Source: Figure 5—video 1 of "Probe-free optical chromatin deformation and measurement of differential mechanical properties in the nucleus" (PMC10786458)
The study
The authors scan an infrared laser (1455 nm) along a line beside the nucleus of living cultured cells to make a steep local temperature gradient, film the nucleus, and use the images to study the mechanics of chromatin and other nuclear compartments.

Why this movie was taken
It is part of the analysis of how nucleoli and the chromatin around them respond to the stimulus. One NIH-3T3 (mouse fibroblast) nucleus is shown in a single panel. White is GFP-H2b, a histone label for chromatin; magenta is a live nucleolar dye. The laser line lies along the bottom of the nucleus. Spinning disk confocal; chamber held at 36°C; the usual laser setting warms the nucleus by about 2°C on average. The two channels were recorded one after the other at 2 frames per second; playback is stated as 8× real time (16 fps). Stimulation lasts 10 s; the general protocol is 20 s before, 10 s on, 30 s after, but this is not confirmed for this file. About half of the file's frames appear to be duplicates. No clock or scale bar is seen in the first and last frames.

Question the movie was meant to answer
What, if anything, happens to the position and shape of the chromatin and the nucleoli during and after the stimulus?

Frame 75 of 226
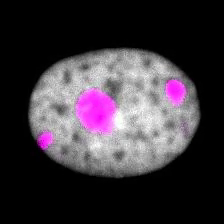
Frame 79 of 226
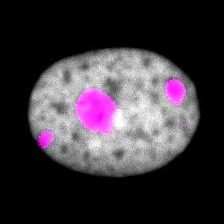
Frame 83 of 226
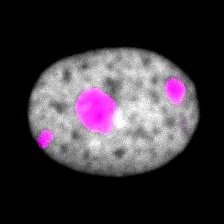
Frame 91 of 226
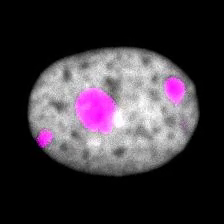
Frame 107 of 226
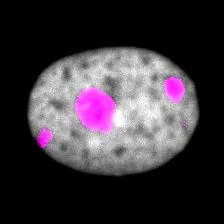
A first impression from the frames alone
The elongated gap bows into a chevron, as if chromatin advances fastest midway between two slow boundaries. Seen: at baseline the gap is a shallow slanted band. During heating (frames 83-109) its middle rises into an apex while the end by the chromocenter and the end toward the nuclear edge lag, and it flattens again after switch-off. This gap also moved more (nearly six percent of the short axis) than the round gap closer to the heat (about four), so displacement does not simply fall with distance from the laser. Inference: chromatin probably behaves as a medium driven through the space between a near-stationary nucleolus and a tethered envelope, with a profile peaked mid-channel. A body force resisted by attachments at both sides would produce this, and the bend would give a drag or elastic screening length. A local soft spot, or gap contents moving differently from chromatin, could also produce it.

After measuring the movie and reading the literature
Chromatin slides fastest away from stuck structures
In one nucleus warmed along its lower side, chromatin next to a stationary nucleolus and near the nuclear edge hardly moved while chromatin between them slid furthest, so an already bent DNA-poor gap there became more bent and then relaxed.

No movie offers a second labelled static nucleolus and nothing was perturbed, so the proposed cause is untested. What follows is one gap in one nucleus.

The bend is real but was described too simply. During heating the chromatin-poor gap rises 4.6 px at its chromocenter end, 7.8 px in the middle and 7.2 px at its far end. The bow reaches 1.9 px against baseline scatter of 0.19 px, builds through the stimulus and mostly disappears afterwards. The gap already has an apex before heating, the far end scarcely lags, and a separate round void merges into the far arm.

Chromatin texture shows the same pattern: 1.8 px at the nucleolar edge, 8-9 px near x=139-145, about 5 px further out and about 3 px near the envelope. Artificially shifted frames returned the imposed motion without a false hump. The gap is therefore a marker carried by sheared chromatin, and its contents do not outrun it. Both lateral channels of this nucleus peak between nucleolus and envelope, nearer the nucleolus in the narrower one.

Several results go against a clean two-wall profile. The right-hand peak is off centre with a second shoulder, displacement above the nucleolus is flat, and a spot above the gap exceeds an elastic model by about 2 px. That model explains 34% of variance with only the envelope fixed and 68% with measured nucleolar displacements imposed, which shows consistency only.

The distance claim holds for the two gaps compared, but it is mainly left-right: chromatin directly beneath the elongated gap moves 7.8 px.

Three of three other heated nuclei have slow sides and a faster interior, and one of one unheated nucleus has no such field. That repeats the edge effect, not the nucleolar one.

The source paper already makes the central point in this very nucleus. Figure 5b maps short vectors at the nucleolus and long ones beside it. Figure 5c reports rising displacement through perinucleolar shells in nine nuclei, read as binding to the nucleolus plus network effects over up to 1.5 um. Low displacement near the lamina is also stated. What is left is the gap's shape, which follows from that field, and a hint that the gradient reaches further when the channel is wider. Plotting displacement against distance from the nucleolus in the nine published nuclei, sorted by channel width, would test it.

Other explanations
1. Local soft spot beside the gap, on top of the smooth profile. For: about 2 px excess over the elastic fit at x=139-154, y=112-128, with tracker bias there only 0.2-0.4 px. Against: displacement drops abruptly to 4-5 px at y=111, texture is weak, and one nearby track failed to return (7.85 px at the end). About 35% as an addition, 10% as the whole story.

2. Gap contents moving differently from chromatin. Against: at x=139 chromatin below (7.8 px) and above (8.3-8.9 px) moves as much as or more than the gap (6.7 px). About 5%.

3. Apparent bending from merging with the neighbouring void. True for part of the far arm; cannot explain the near-arm tilt or the texture profile. About 10% for the whole effect.

4. Out-of-plane motion or refocusing. Not excluded in a single plane. Against: growth and reversal with the stimulus, tracking correlations 0.82-1.00. About 10%.

5. Uneven heating along the line. Not measured for this nucleus; could shape left-right asymmetry, not the low at the nucleolus. About 10% as main cause.

6. Noise, drift, compression or tracker artefact. Baseline bow SD 0.19 px against 1.9 px; uniform synthetic shift returns no hump. Below 2%.

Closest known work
Nearest: PMC10786458 (source; opened). Same nucleus, same graded displacement around the static nucleolus, same attachment reading. Left as new: only the gap's shape, and displacement followed across the whole channel beyond 1.5 um.

PMC12359041 (opened by keyword): simulations in which heterochromatin must be tethered to the lamina to transmit force; whole-nucleus stretching, no nucleolar obstacle in the passages read.

PMC4490570 (abstract only): envelope tethers stiffen nuclei; no internal displacement field in the abstract.

PMC6879204 (opened by keyword, no matching passage; abstract): unforced nucleolar motion, not driven chromatin.

PMC13144362 (abstract only): Ki-67 anchors chromatin at the nucleolar surface; a possible anchor.

Keizer et al. 2022, cited by the source, was not found in my search.

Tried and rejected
Dense tracking from baseline straight to peak fell into wrong minima at the gap (negative values); replaced by sequential tracking, then checked with synthetic shifts. The first ridge path included x=152-155, which belongs to the neighbouring void and gave false negative values; limited to x=123-149. Pinning the chromocenter too gave no better overall fit (R2 0.68 both ways). Searches for driven chromatin displacement around nucleoli found only the source.

